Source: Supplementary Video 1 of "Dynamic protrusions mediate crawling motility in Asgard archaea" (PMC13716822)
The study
The authors set up oxygen-free live-cell microscopy for cultivated Asgard archaea, the closest known prokaryotic relatives of eukaryotes, and examine the shape and behaviour of cells attached to glass. Earlier work described these cells as a central cell body with thin protrusions.

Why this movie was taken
It shows whole fields of view from the two imaging setups. Left: upright phase contrast (PC), in a sealed flow chamber. Right: inverted differential interference contrast (DIC), in a flow chamber kept under N2:CO2 gas at 22 °C. The panels are separate experiments, not the same cells. The sample is an untreated enrichment culture of Candidatus Lokiarchaeum ossiferum, which also contains bacterial partners (Halodesulfovibriae, Spirochaetes), so not every object need be the archaeon. No stain or fluorescent marker is mentioned; contrast is optical only. Shown at 60 s per frame; the printed clock starts at 00:00 min and the left panel reads 19:00 min in the last usable frame. Scale bars 20 µm.

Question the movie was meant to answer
What do glass-attached cells look like in each imaging setup, and what, if anything, changes over time?

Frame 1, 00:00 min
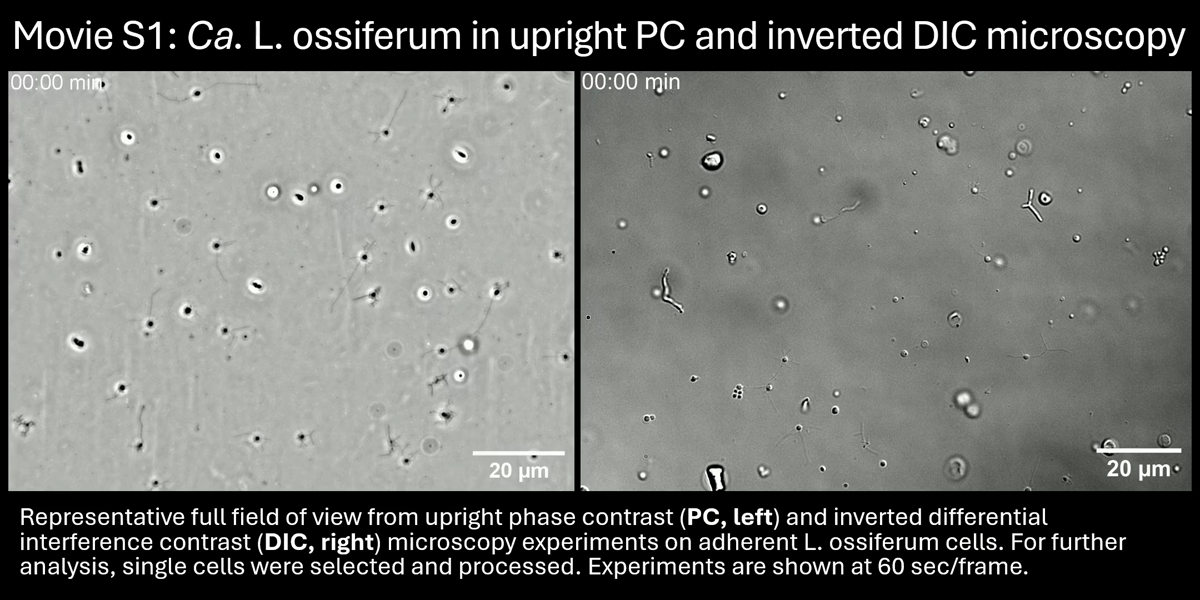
Ca. Lokiarchaeum ossiferum is an anaerobic Asgard archaeon that lives alongside bacterial partners, probably exchanging metabolic products with them. Earlier cryo-electron tomography showed filaments of its own actin, Lokiactin, in the cell body and protrusions, so an internal scaffold probably supports this shape. The experiment asks whether that architecture is fixed or remodelled in living cells. Because the archaeon reportedly takes days to double, any shape change within minutes would point to cytoskeletal and membrane activity or passive bending, rather than growth.

At the start, many attached cells already have the expected form: a compact body roughly 1–2 µm across sends out several thin processes. These differ from cell to cell. Some cells carry short, radiating arms, while others extend one dominant process for about 10 µm or more, with side branches or kinks on a few. The strongly haloed ovals and rods lack visible processes and are probably bacteria, though protrusion-free archaea remain possible; one two-lobed body could be dividing or two touching cells. In the separate DIC culture, fine processes radiate from a few small bodies, among many rounded objects and thicker branched or wavy forms whose identity is uncertain. A single frame cannot show whether any process is growing, retracting or moving.

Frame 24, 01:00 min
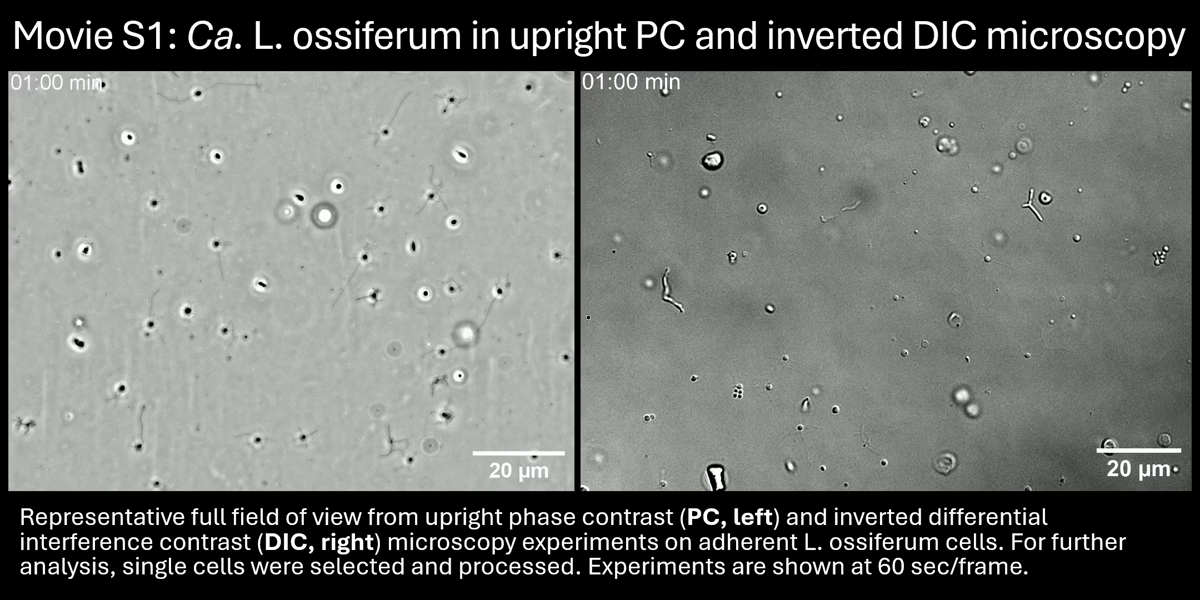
Lokiarchaeum cells extend several processes within one minute, while their bodies stay anchored. In the phase-contrast culture, one multi-armed cell near the upper right lengthens its kinked upward arm from about 4.5 to nearly 7 µm and its lower-left arm from about 3.7 to 5.2 µm. Left of centre, another cell puts out a new thin arm of about 3.7 µm. Nearby long processes keep almost the same length and path, so field drift or a general focus change is unlikely. This is too fast for growth of the cell. Lokiactin assembly at the tips could push the membrane outward. An arm settling into focus would look similar over one step, but in a 2-s recording of this same multi-armed cell from the same study (Supplementary Video 3), both arms lengthen gradually, without swinging in.

Attachment also differs. One compact body at the upper edge shifts about 5 µm while most process-bearing cells hold position, so it is probably loosely held, drifting or swimming. The haloed spheres shift and defocus, consistent with unattached material in the medium. In DIC, a wavy filament stays after the small body at its end disappears from view; its identity remains unclear.

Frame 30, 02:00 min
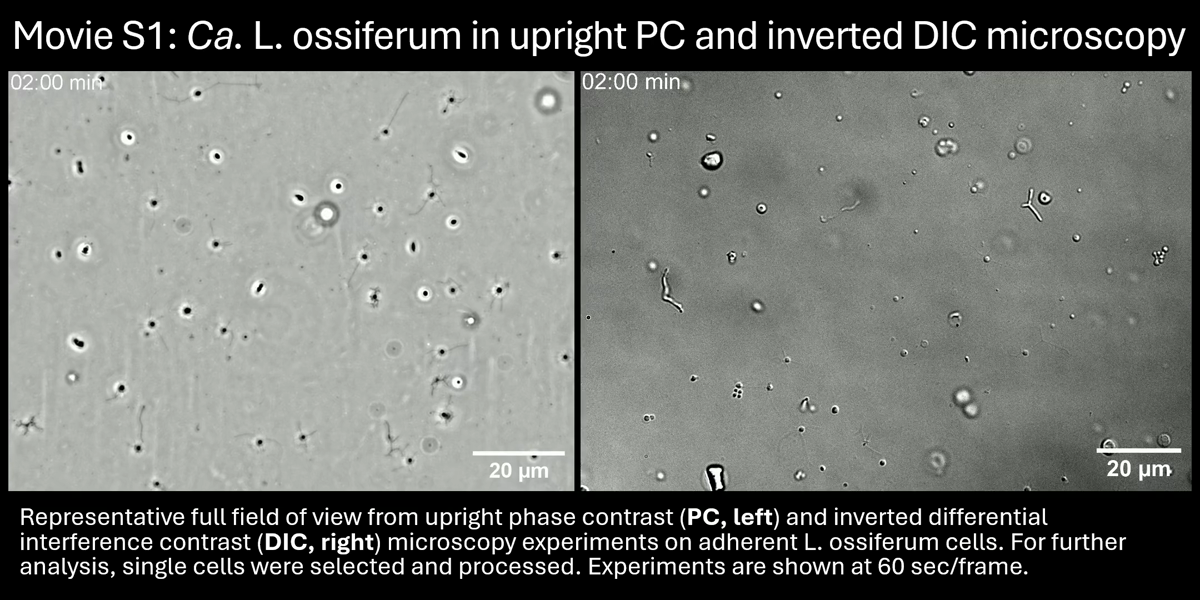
Several attached Lokiarchaeum cells lose a long reach within this minute and keep their grip on the glass. In phase contrast, the cell toward the right, whose process ran at least 10 µm toward a haloed sphere, now has two arms of about 4 µm on that side. A star-shaped cell nearer the centre shortens its process from about 13 to 7.5 µm, its lower neighbour loses a thick 4 µm arm, and two cells further left each lose one of about 8 µm. The bodies stay put. A general focus change is unlikely, because the long process near the top persists and two other cells lengthen arms: from about 5 to 7 µm at upper right, and from 3.7 to 5 µm left of centre. The coincidence may be chance, or a brief flow pulse may have freed weak attachments; Lokiactin disassembly or membrane tension could then draw arms in. The strand beyond the right-hand process's former end belongs to the cell below, whose own arm had been meeting it.

A haloed rod near the centre pivots in place, as a partly tethered bacterium might. In DIC, the thick kinked and branched forms hold their shape, while several round bodies shift or defocus, consistent with loose attachment or suspension.

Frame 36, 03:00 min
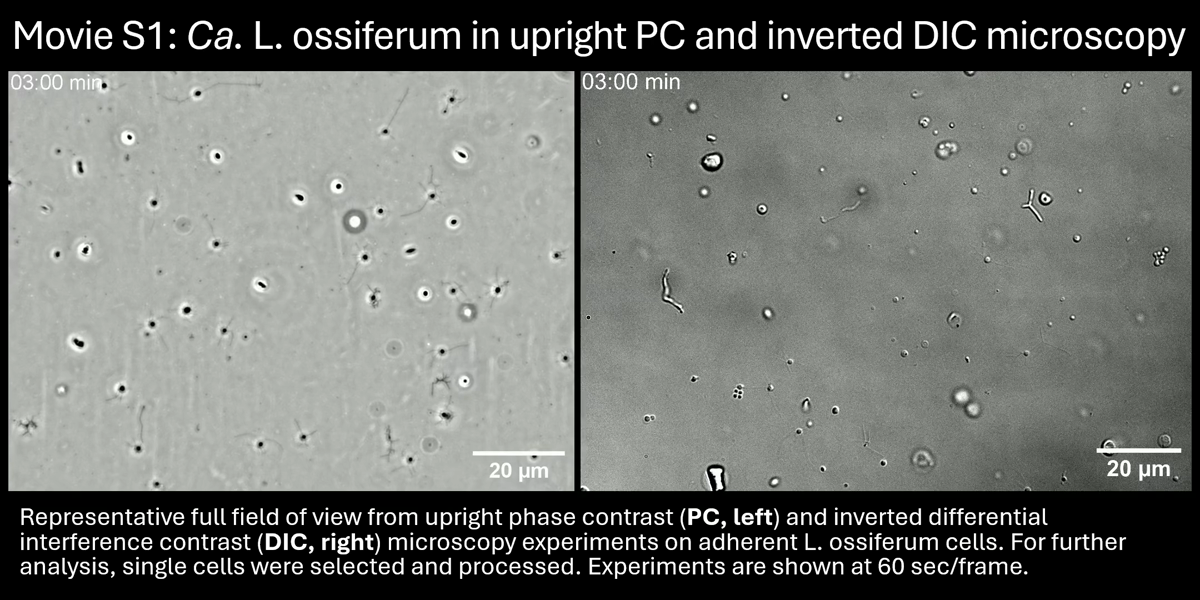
Two Lokiarchaeum processes keep extending at a steady pace while other cells reposition short arms, all without giving up their anchorage. In phase contrast, the multi-armed cell's lower-left arm goes from about 7 to 9 µm, and the upward arm left of centre from about 5 to 7 µm. Both have advanced by roughly 2 µm in each of the last two minutes or so, which fits continuous Lokiactin-driven outgrowth better than arms tilting into focus. A star-shaped cell at right loses one of its two downward-pointing arms and now has one pointing up, and a branched cell lower down splays its bunched arms apart. The long straight process near the top keeps nearly the same course, so these changes belong to individual cells.

A haloed rod near the centre turns through nearly a right angle while barely changing place, and another rotates at left, again consistent with tethered bacteria. A large sphere drifts about 6 µm as settled cells hold still. In DIC, a bright body lies near the opposite end of the wavy filament from the one lost earlier. The filament does not move, so these are probably separate drifting objects rather than part of it.

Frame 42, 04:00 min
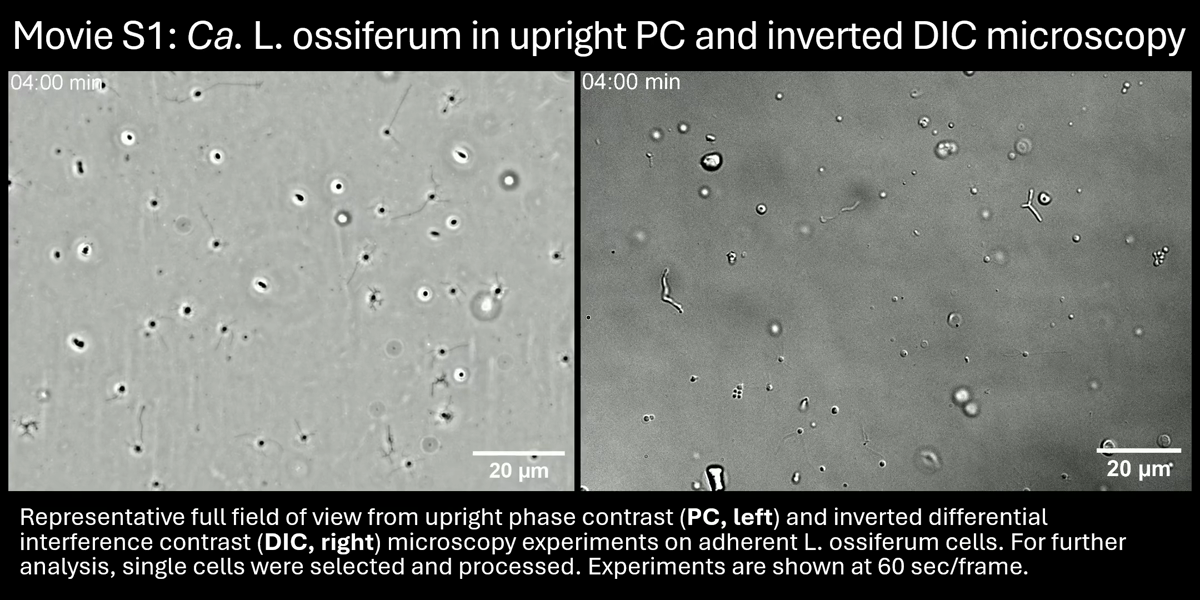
Attached Lokiarchaeum cells keep extending long processes from fixed bodies. In phase contrast, the three-armed cell in the upper right (the multi-armed cell followed so far) carries its bent lower-left process from about 9 to nearly 11 µm, so it has almost tripled since the start at close to 2 µm/min, about 30 nm/s. A right-hand arm of about 4 µm also becomes clear. The upward arm left of centre reaches nearly 10 µm at a similar rate. Lokiactin assembly pushing the membrane outward would fit this sustained pace; repeated settling into focus would not easily do so. The cell near the top keeps its long process and shows a faint second arm, while the compact branched cell at lower left of this group spreads its arms.

A haloed rod moves about 6 µm and changes its heading, fitting a swimming or drifting bacterium. A defocused sphere partly covers the star-shaped cell, so its lower arms cannot be scored.

In DIC, a cell right of centre loses the fork in its process, which now runs almost straight for about 10 µm. One branch probably let go, and tension straightened the rest. The wavy filament is unchanged.

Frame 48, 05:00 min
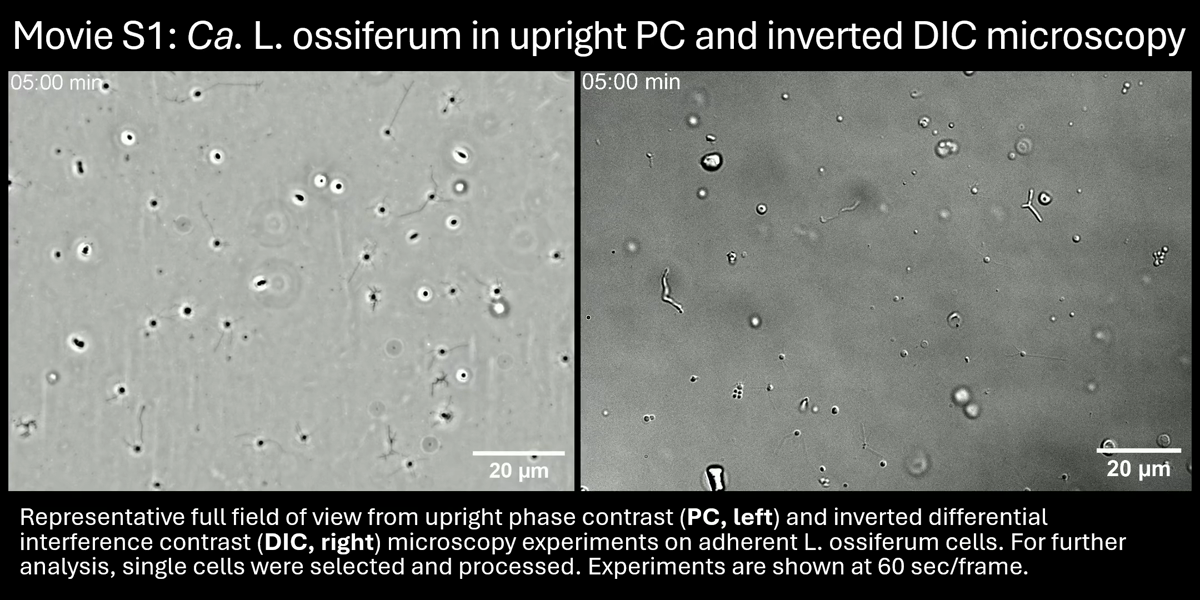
One Lokiarchaeum cell now moves its body as well as its arms. In phase contrast, a cell below and left of centre shifts about 1.3 µm away from the held tip of a long trailing process, which lengthens from about 5 to 6.7 µm, while its small neighbour stays put. This qualifies the earlier picture of fixed bodies. Tension along attached arms could pull a body this way, but slack attachments yielding to flow could too.

In the three-armed cell, the long process stops advancing and shortens from nearly 11 to about 9 µm, while the kinked upward arm keeps its length of about 6.5 µm. Net Lokiactin disassembly in one arm but not its neighbour would fit. The compact branched cell gathers its lower arms into a downward bunch but keeps its upper ones spread, so that part of its splaying was reversible. Near the top, the long process now reaches nearly 13 µm and carries a short spur close to its tip.

In DIC, the straight process right of centre, faint last minute, is now clear along its 10 µm. One haloed rod pivots in place and another travels nearly 5 µm, probably bacteria.

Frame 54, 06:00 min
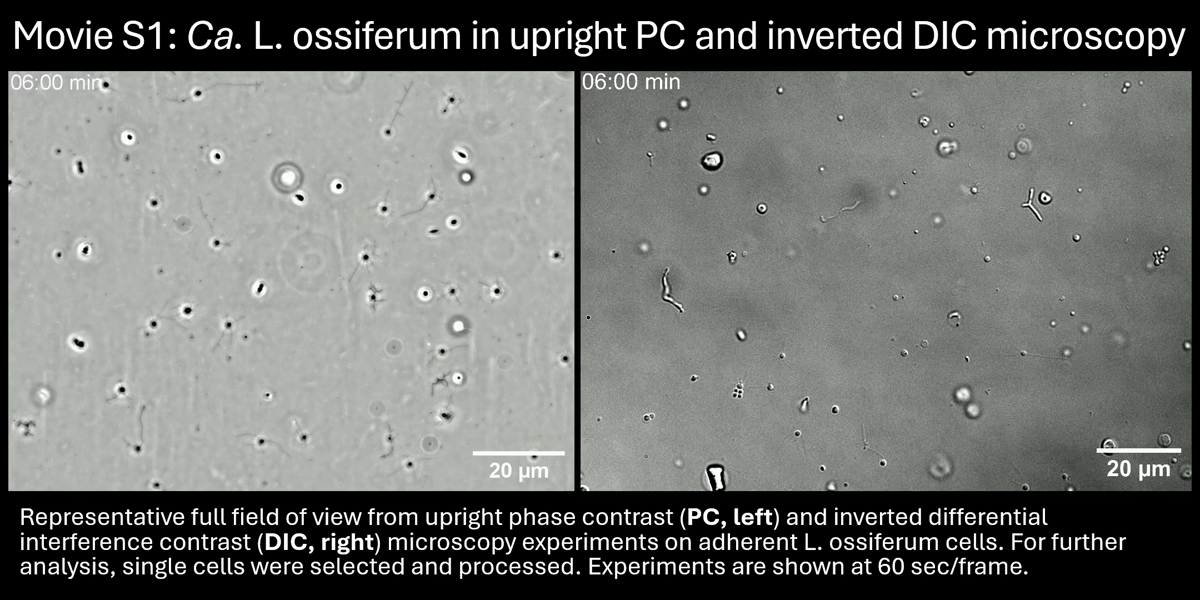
Lokiarchaeum cells are changing individual arms on a fixed body again, and one now buds branches from the side of a process. In phase contrast, the long process near the top stays nearly 13 µm while two short side branches appear midway along it. New membrane projections can therefore arise away from the body, perhaps from local Lokiactin assembly. The three-armed cell draws in or loses sight of two arms: the kinked upper one, about 6.5 µm before, fades, and the right one is reduced to about 2.3 µm, while the long lower-left process barely changes. A general focus shift would affect neighbours too, so local control is plausible, though arms tilting off the glass remain possible.

The compact branched cell keeps its upward and downward sets and adds a sideways arm. The sphere has cleared the star-shaped cell, whose short arms now fan mostly upward and sideways.

One haloed round cell seems to leave the glass, since a defocused sphere now sits about 7 µm away. A two-lobed haloed rod pivots, probably a tethered bacterium. In DIC, the straight process persists, so it was not a one-frame focus effect.

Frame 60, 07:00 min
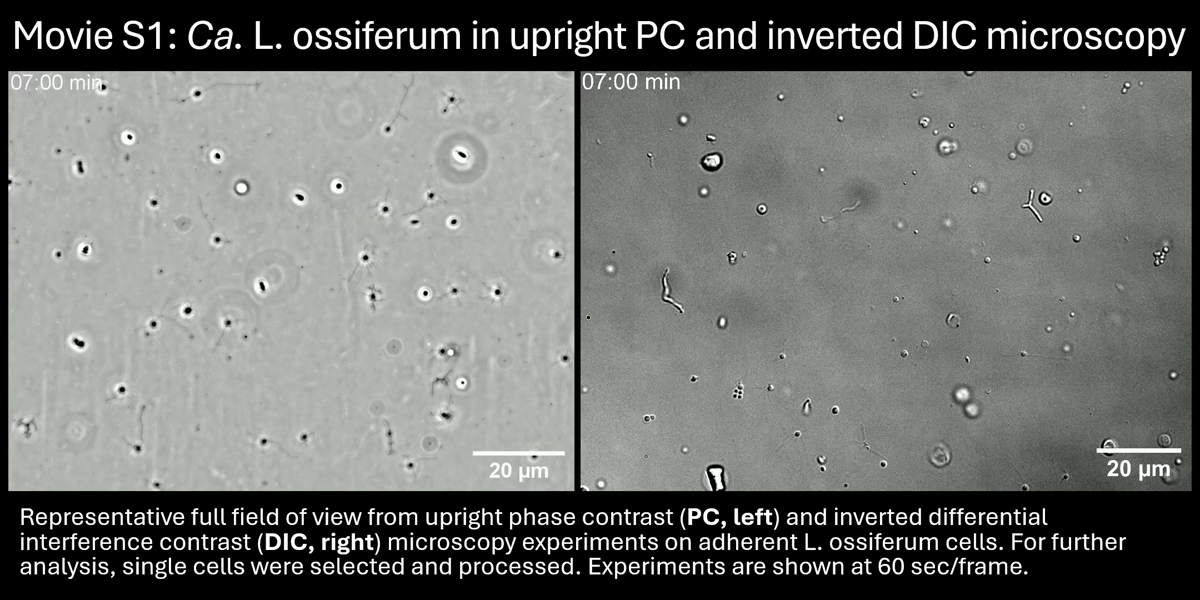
Lokiarchaeum cells are redeploying arms on several sides of anchored bodies, so the losses seen a minute ago were reversible. In phase contrast, the three-armed cell lengthens its right-hand arms from about 2.3 to 3.8 µm, while its upper arm is reduced and its lower-left process persists at about 8 µm. A gain of about 25 nm/s resembles the pace of its earlier outgrowth, so Lokiactin assembly is plausible, though an existing arm settling back into focus would look the same. On the long process near the top, one of the new side branches grows to about 2.4 µm.

The star-shaped cell regains downward arms, and its left neighbour now extends one about 4 µm toward a haloed round body. The compact branched form keeps its forked layout but reaches further upward. A drifting sphere now covers the base of a lower cell's right arm, preventing a length judgement.

A haloed oval travels nearly 5 µm, and the two-lobed rod pivots again, both probably bacteria. In DIC, the straight process persists. The two lobes of a small process-bearing body near the bottom now lie about 1.1 µm apart along its arm; material may be shifting within one cell, or two bodies may be separating.

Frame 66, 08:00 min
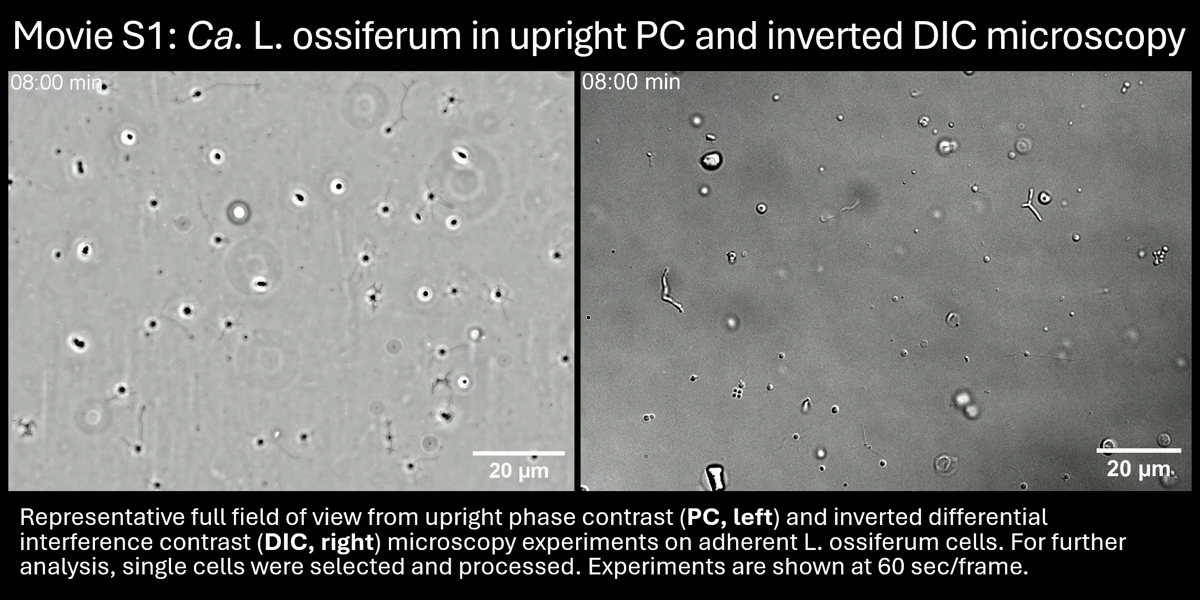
Lokiarchaeum cells can rearrange even arms that had been stable for minutes. In phase contrast, the cell near the top keeps its long process, but the straight shaft is now bent at the side branch that budded from it. The branch tip holds while the branch shortens, so it has apparently gripped the glass and drawn the shaft sideways: a good sign of tension. The three-armed cell keeps its body in place, while its roughly 8 µm lower-left process is replaced by an arm of about 4 µm and others about 5 µm long reach to the lower right. In a 2-s recording of this cell from the same study (Supplementary Video 3), the long arm curls up and draws in within about 20 s, as if its tip had let go. A neighbouring oval turns and sits about 1 µm closer; in that recording it wanders several µm within seconds, so it is probably a motile or loosely held bacterium rather than pulled by an arm.

The branched cell at lower right spreads antler-like arms, and the star-shaped cell shows a downward arm of about 5 µm. The drifting sphere clears the lower cell, exposing a right arm of about 5–6 µm that was probably already there. A haloed rod turns roughly 90° in place. In DIC, the thick kinked and branched forms stay unchanged.

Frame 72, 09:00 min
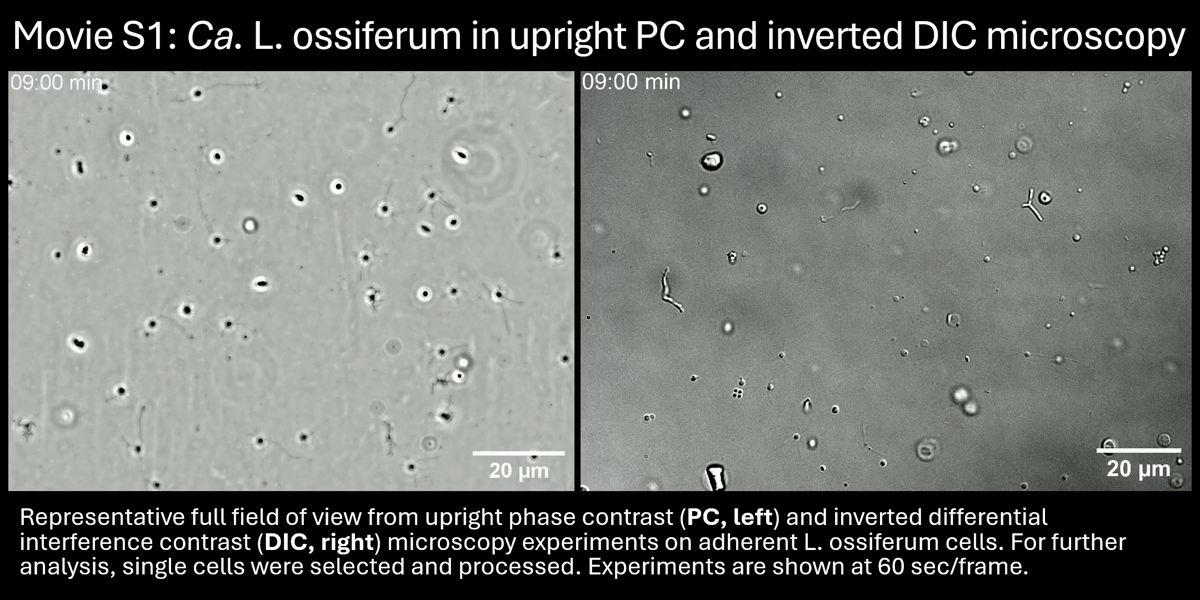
Lokiarchaeum cells keep redistributing their arms around nearly stationary bodies. In phase contrast, the star-shaped cell at right now holds a straight downward arm of about 8 µm, where about 5 µm was visible, and its right-hand arm has also lengthened, from about 3 to 5 µm, beside a clearer one pointing up and away. Lokiactin assembly could extend arms by this much in a minute, but bent arms straightening or settling into focus would look the same. The long process near the top reaches nearly 14 µm and keeps its new kink.

The three-armed cell keeps its short lower-left and longer lower-right arms, so the lost long process has not returned. Its oval neighbour moves about 3 µm away and turns, which fits a loosely attached bacterium.

The antler-like cell at lower right regroups into a denser form with one arm reaching a haloed round body, which shifts nearly 2 µm closer. That body has shifted by similar amounts before without contact, so pulling is not needed to explain it, and a sphere drifting in beside it suggests flow. DIC's thick branched forms persist.

